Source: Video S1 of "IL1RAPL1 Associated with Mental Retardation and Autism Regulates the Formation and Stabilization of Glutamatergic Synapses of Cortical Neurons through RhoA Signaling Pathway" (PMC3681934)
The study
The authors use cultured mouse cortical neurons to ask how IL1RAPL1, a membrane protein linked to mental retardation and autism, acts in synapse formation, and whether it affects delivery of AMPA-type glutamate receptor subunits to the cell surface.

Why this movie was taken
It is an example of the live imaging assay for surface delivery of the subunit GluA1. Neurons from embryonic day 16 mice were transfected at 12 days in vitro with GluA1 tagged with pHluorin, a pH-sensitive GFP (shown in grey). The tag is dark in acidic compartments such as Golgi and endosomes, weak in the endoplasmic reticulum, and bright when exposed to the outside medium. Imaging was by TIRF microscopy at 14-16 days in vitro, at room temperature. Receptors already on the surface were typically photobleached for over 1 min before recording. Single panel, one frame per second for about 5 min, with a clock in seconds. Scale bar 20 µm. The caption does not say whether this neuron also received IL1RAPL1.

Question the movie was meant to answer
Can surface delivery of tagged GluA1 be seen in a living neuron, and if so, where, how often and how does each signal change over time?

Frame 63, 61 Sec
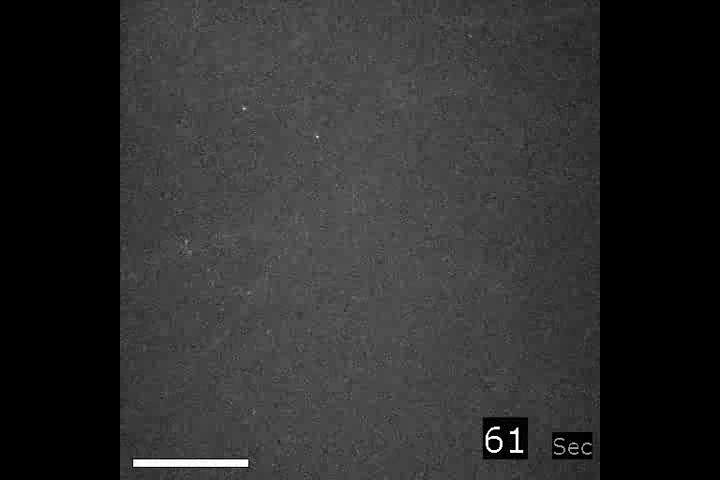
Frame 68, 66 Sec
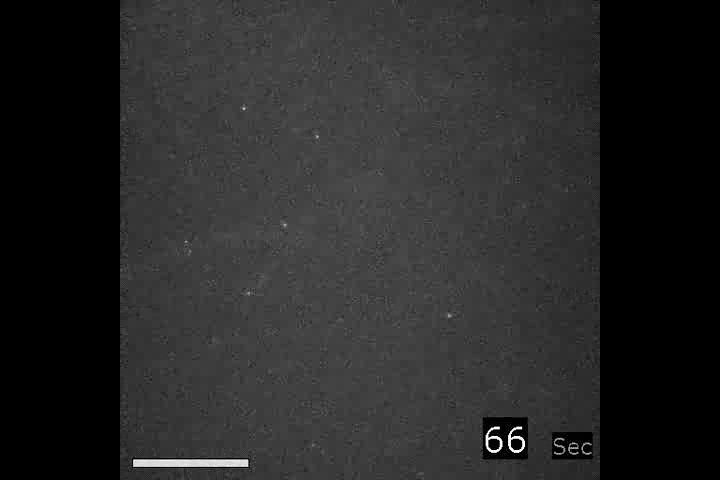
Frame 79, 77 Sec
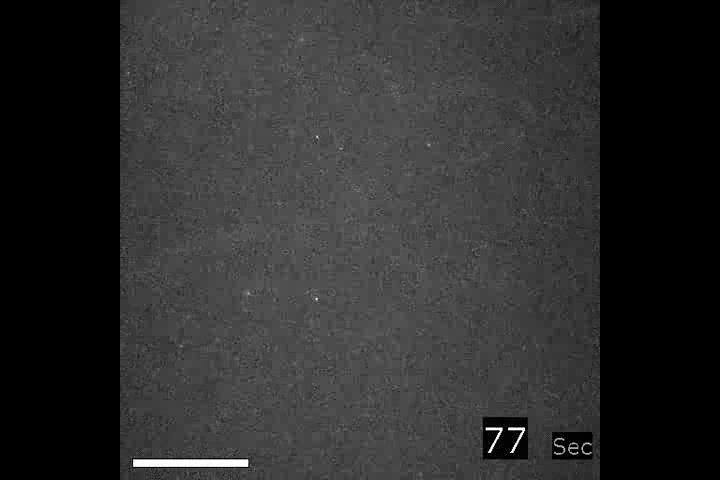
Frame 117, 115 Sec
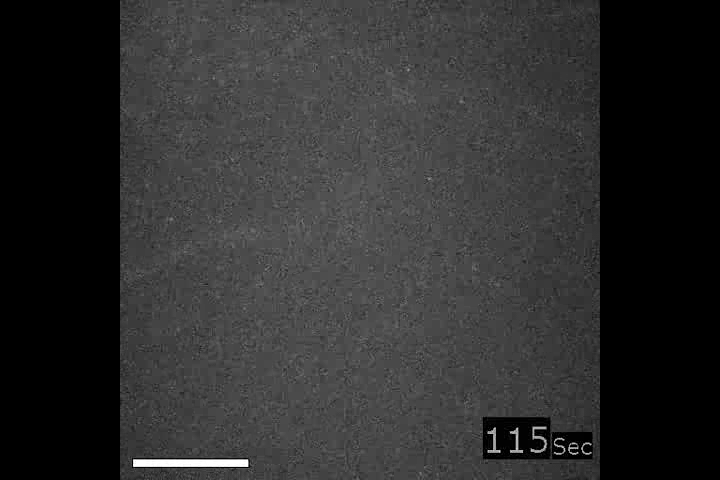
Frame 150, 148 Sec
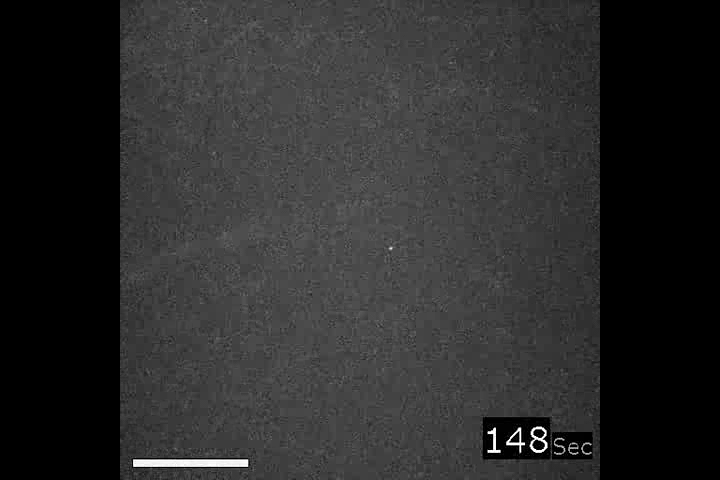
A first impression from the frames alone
Lasting GluA1 puncta stay level and then vanish in about one frame, as single or few emitters would. Frames: several diffraction-limited puncta switch on abruptly, stay fixed at roughly constant brightness for about 20-45 s, then disappear within about a second with no preceding fade and no spreading. Established: a vesicle emptying many receptors by full fusion should decay progressively as receptors diffuse. Inference: the signal may come from one or a few tagged receptors held in a confined patch until the last tags bleach, or from a compartment whose pore stays open and then shuts. A non-secretory alternative also matters: pHluorin molecules left dark by the pre-bleach may return from a long-lived dark state, giving abrupt on/off spots with no fusion. If so, part of what the assay counts as delivery would be photophysics.

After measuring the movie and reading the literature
Counted receptor deliveries switch on and off squarely
In one recording, 18 of 23 measurable glowing dots that the authors marked as receptors arriving at a neuron's surface fit a square on/off pulse better than a steady fade, as a few blinking or bleaching tags would give, but whether membrane fusion lit them is untested.

The decisive controls are missing: no fixed, untransfected, fusion-blocked or altered-laser recording is available, and no single-tag brightness standard. What follows separates what is seen in one recording from what is inferred.

When a vesicle fuses fully, its spot should brighten, then fade and spread as receptors diffuse away (established knowledge). The three spots named by the first reader do not. They appear within about a frame, stay level for 22, 45 and 38 s, keep their width and position, and go dark in one or two frames. The sharp end is firm for the first; the third would allow a fall of up to about 3 s.

The authors marked events with arrowheads in Figure 7B, and these three are among them. I fitted all the marked events. Of 23 that could be measured, 18 fit a square pulse better than a steady exponential fade, 3 fit the fade better (one cut off by the movie's end, one very weak), and 2 are undecided. Compression and rescaling do not explain this: ends are scattered across the codec cycle, and Video S2, the same data laid out along time, has the same edges. S2 is not a second experiment.

One or a few stationary emitters that bleach or go dark is the best explanation, about 60%. The main rival is a compartment whose pore stays open and then shuts. Synthetic plateaus ending in a 3 s fall also passed as steps in 31 of 36 cases, so the step test alone cannot reject it. A 3 s fall is excluded in 13 of the 23 events. Published persistent events recur at one site and normally fade over more than 3 s. Brightness shows no clear quantum and some spots have several levels.

Whether the emitters arrived by fusion is open. Bleached tags can return and impurities can blink. Spots do not favour visible processes, 13% of 397 against 13% of area, but the mask misses faint branches, one beside the third spot. Against pure artefact, event frequency changes with IL1RAPL1 and ROCK inhibition, and other SEP-GluA1 work ties 30 of 31 events to recycling endosomes.

The paper partly reports this: its legend names the sudden rise and disappearance, as surface expression. One repeating site carries three arrowheads, though its positions shift slightly, so a single blinking molecule is not shown. The two earlier papers most likely to describe such plateaus could not be opened.

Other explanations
1. Persistent fusion whose pore stays open, then closes (about 30%). For: published persistent events, including SEP-GluR1, hold receptors and recur at one site; with bafilomycin that paper saw a plateau then a fall in under 3 s (PMC4217495). My step test cannot reject a plateau with a short fall, and C allows a 3 s fall. Against: its untreated persistent events fade over more than 3 s; 13 of 23 events here exclude a 3 s fall.
2. Full fusion with spreading receptors (under 5% for step-like events). Against: no steady fade in 18 of 23; no widening in A-C. A minority may be this (x345, y277).
The next two are possible origins of the emitters and overlap the best explanation:
3. Dark-state return after pre-bleach (perhaps 25%). For: GFP photoswitching is known; pre-bleach over 1 min. Against: nothing here tests it, and recurrence may be repeated fusion.
4. Impurities on glass (perhaps 15-20%). For: no preference for visible processes, 13% of 397 events within 4 px of the brightest-decile structure against 13% of area; long events 11% of 38 against 13%; 13 of 16 strong events lie 43 px or more away. Against: the mask misses faint branches (C and L sit on or beside one), two strong events lie on it, and event frequency changes with IL1RAPL1, NLGN1 and ROCK inhibitor.
5. Codec or display artefact (under 3%).

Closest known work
Nearest: PMC4217495 (opened at passages). Same: lasting, fixed, recurring puncta of tagged surface receptors including GluR1. Differs: slow decay, read as pore closing and reopening. Left as new: square-pulse shape with bounded fall times for this paper's own marked events.
PMC8419334 (opened at passages): SEP-GluA1 insertions lasting seconds, 30 of 31 on recycling endosomes, so genuine fusion events of this tag exist. Differs: decaying signals along dendrites with a second marker.
PMC4169462 (opened at passages): GFP photoswitching distorts bleach-based assays; FRAP, not exocytosis.
PMC6210800 (opened at passages): impurities mimic single molecules; different sample and power.
PMC10400899 (one passage): review; fluorescence decays with various kinetics after exocytosis, bleaching isolates events.
PMC6258823 (opened at passages): nothing on steps there.
PMC3249441 and PMC6705249, the most relevant earlier exocytosis papers cited, could not be opened, so prior description of such plateaus is not excluded.

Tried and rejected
Codec persistence: rejected. Per-frame rescaling: real, corrected. First detection pass was swamped by overlay and noise. Brightness quantum: not found. Site J as one blinking molecule: not shown, positions shift and the faint period 220-243 could not be fitted. Recurrence excess (34 sites against about 6 by chance) not relied on, since broken tracks and uneven density inflate it. Step test as proof against pores: dropped after 31 of 36 synthetic plateau-plus-3-s-fall traces were called step. Two arrowheads whose fits fell on the label overlay were dropped, and one weak event (row 38) was probably mislocated.

